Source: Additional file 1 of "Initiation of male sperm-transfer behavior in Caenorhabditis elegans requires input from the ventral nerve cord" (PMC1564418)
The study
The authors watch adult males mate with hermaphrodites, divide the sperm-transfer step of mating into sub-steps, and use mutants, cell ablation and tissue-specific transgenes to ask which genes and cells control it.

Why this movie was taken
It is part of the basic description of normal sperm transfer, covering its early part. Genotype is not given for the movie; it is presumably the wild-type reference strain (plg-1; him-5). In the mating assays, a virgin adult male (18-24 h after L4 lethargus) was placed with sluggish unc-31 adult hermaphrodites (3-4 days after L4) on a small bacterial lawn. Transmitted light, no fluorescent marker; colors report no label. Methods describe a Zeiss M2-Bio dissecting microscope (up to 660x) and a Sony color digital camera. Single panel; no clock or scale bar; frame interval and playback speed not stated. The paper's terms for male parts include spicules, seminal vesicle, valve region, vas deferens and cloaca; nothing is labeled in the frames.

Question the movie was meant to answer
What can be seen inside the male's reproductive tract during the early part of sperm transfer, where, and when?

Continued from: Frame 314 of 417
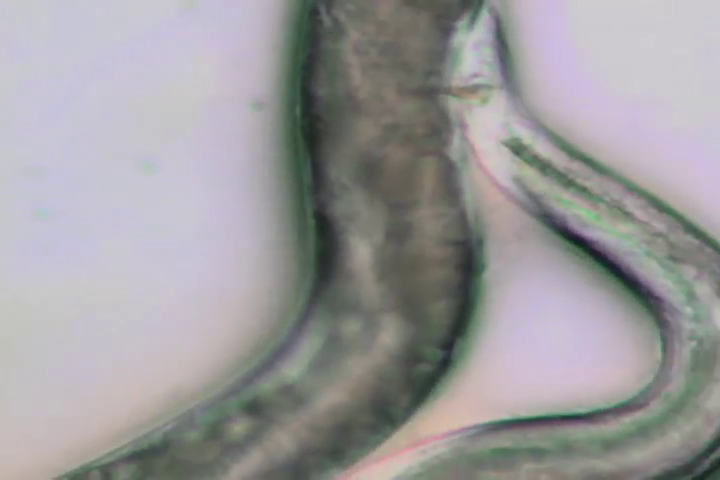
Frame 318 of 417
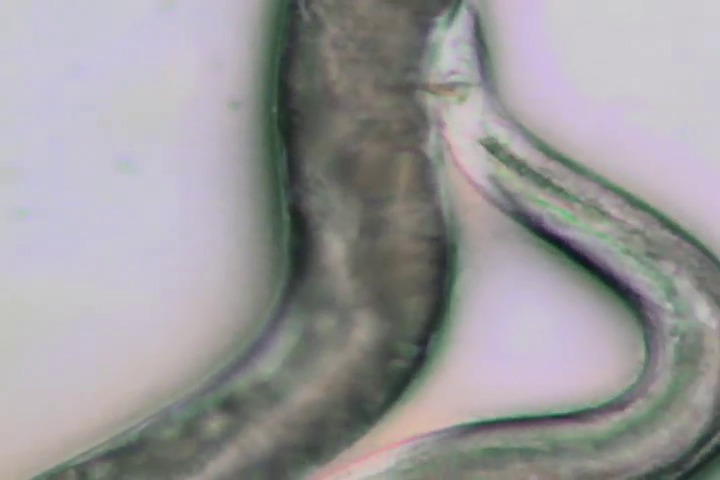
The male stays docked and his reproductive tract shows no visible flow over these four frame steps. Lawn debris shifts almost exactly with both worms, so the field was re-centred toward his arch. The residual creep of the hermaphrodite is again only one or two hundredths of her body width. His spicules keep their angle and their seat in her flank, and the arch holds its shape, so both the protractors and the ventral body-wall muscle are probably still tonically active.

The re-centring exposes a pale, mottled patch beside darker lines on the outer side of his bend. It lay at or beyond the edge of view before, so it cannot be called newly arrived sperm. It could be vas deferens tissue or fluid, or simply tissue in better focus, and whether it moves along the body wall would help to decide. The clear tissue between dark streak and spicules remains empty of granular material, and the valve region is still not identifiable.

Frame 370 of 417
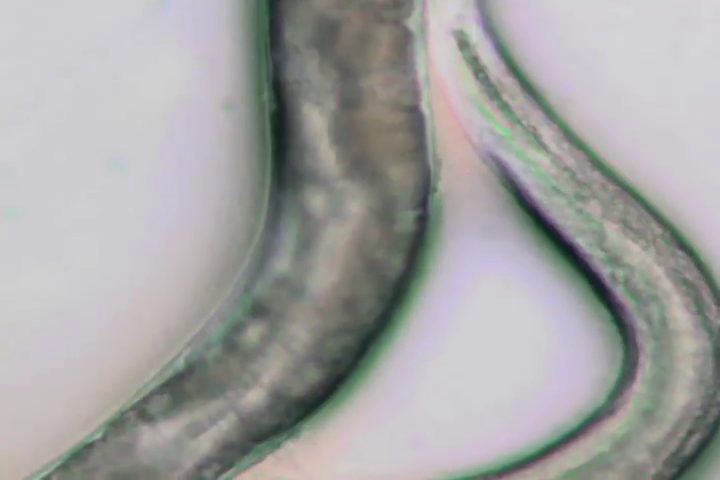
Sperm transfer has probably just been initiated: late in this interval, material starts moving down the male's tract faster than the tissue around it. From about frame 360 a faint granular front appears in the smooth, pale tissue along his ventral side, where the tail-side limb of the bend begins, about three of his body widths ahead of the dark streak's tail end. By now it has run tailward by about four fifths of his body width, while the gut beside it has shifted by less than a tenth. This is what spermatids entering the vas deferens should do, although single cells are not resolved. Between about frames 321 and 345 no such directed motion is seen.

A broader pale, granular band now occupies the bend just behind the starting point. It may be the seminal vesicle or the valve at its exit, but no valve can be outlined. The band's walls move with the body.

The hermaphrodite also crawls head-first by about four fifths of her body width, fastest mid-interval and then slowing, and draws his posterior through its bend. The spicules travel with her flank until they leave the view; the streak keeps pace with her, so the anchor probably holds.

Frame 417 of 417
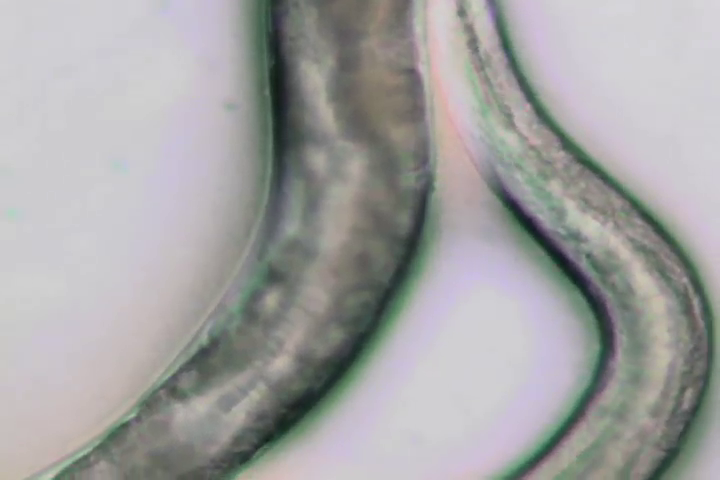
Sperm, or fluid carrying them, now stream down the male's vas deferens toward the tail. The granular front keeps running along his ventral side at about one body width per 13 frames and comes within about a body width of the dark streak's tail end by about frame 390, while the gut alongside has barely moved. The smooth, pale layer it crosses turns coarse and grainy behind it. Further streaks follow the same path until about frame 413, always tailward. The motion is confined to the ventral part of the body, so it is not the trunk being dragged.

Flecks also move tailward inside the tail-side end of the pale band at the bend, between about frames 374 and 386, which points to the band as the source. It is probably the seminal vesicle or the valve region, although neither is outlined and no single spermatid is resolved. The band's walls advance only as far as the rest of his body.

The hermaphrodite crawls head-first by about a quarter of her body width, mostly late, and his arch opens as his posterior follows. His spicules and cloaca are out of view, so whether anything enters her cannot be seen. The movie therefore shows initiation, but not release.

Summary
A *C. elegans* male stores spermatids in the seminal vesicle. After spicule insertion, sperm pass a valve into the vas deferens (initiation) and then drain into the hermaphrodite (release) (PMC4103683). No clock is shown, so times are frame numbers.

At frame 1 the male's tail is docked on the hermaphrodite with his spicules lying lengthwise inside it. From about frame 20 they swing toward her; from about 47 a dark tip passes beyond her edge, and by 60 they stand square to her flank, almost certainly inserted. They keep their seat until the rod leaves the view after about 345. The hermaphrodite slides tail-first, mainly up to frame 95 and again by 162, then reverses and crawls head-first (about 203–248, 275–311 and 318–417). His tail follows her both ways while his ventral arch changes shape.

From about frame 360 granular material runs tailward along the ventral side of his posterior, through to about 413.

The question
Largely answered. The first resolvable internal movement begins at about frame 360, some 300 frames after the spicules seat, at the tail-side edge of his bend. That lies about three of his body widths ahead of the tail end of the dark streak, probably the end of his gut. A granular front moves toward the cloaca at about one body width per 13 frames and comes within about a body width of that end by about frame 390, while the gut beside it moves by less than a tenth of a width up to then. More material follows. The same analysis shows no directed flow in frames 321–345, nor in 121–148 at lower magnification. This fits sperm passing from the seminal vesicle into the vas deferens.

The pale granular band at the bend, in which flecks also move tailward, is probably the seminal vesicle or valve region, but neither is outlined and single spermatids are not resolved. The cloaca is out of view by then, so release into the hermaphrodite is not shown. Frames 149–320 could hide small movements, because zoom, focus and framing change.

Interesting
1. Sperm movement lags far behind insertion. If the file plays at about 30 frames per second, which is a guess, the lag is about 10 s; other work reports about 7 s to valve opening and about 14 s to sperm movement (PMC4103683). A second signal may therefore be needed after the spicules seat. Imaging valve calcium and labelled sperm together, with a known frame rate, would test it.

2. The spicule anchor holds while the hermaphrodite moves in both directions. At 275–311 the rod travels as far as a notch in her flank, about a third of her body width. I am confident of the attachment, less so of its mechanism. Comparing slippage after ablation of protractor muscles or spicule motor neurons would test it.

3. Flow starts while the partner is crawling and the male's arch is opening. The opening could help empty the store, or the two could coincide. I hold this loosely, from one mating. Recording many matings with immobilised partners would separate them.

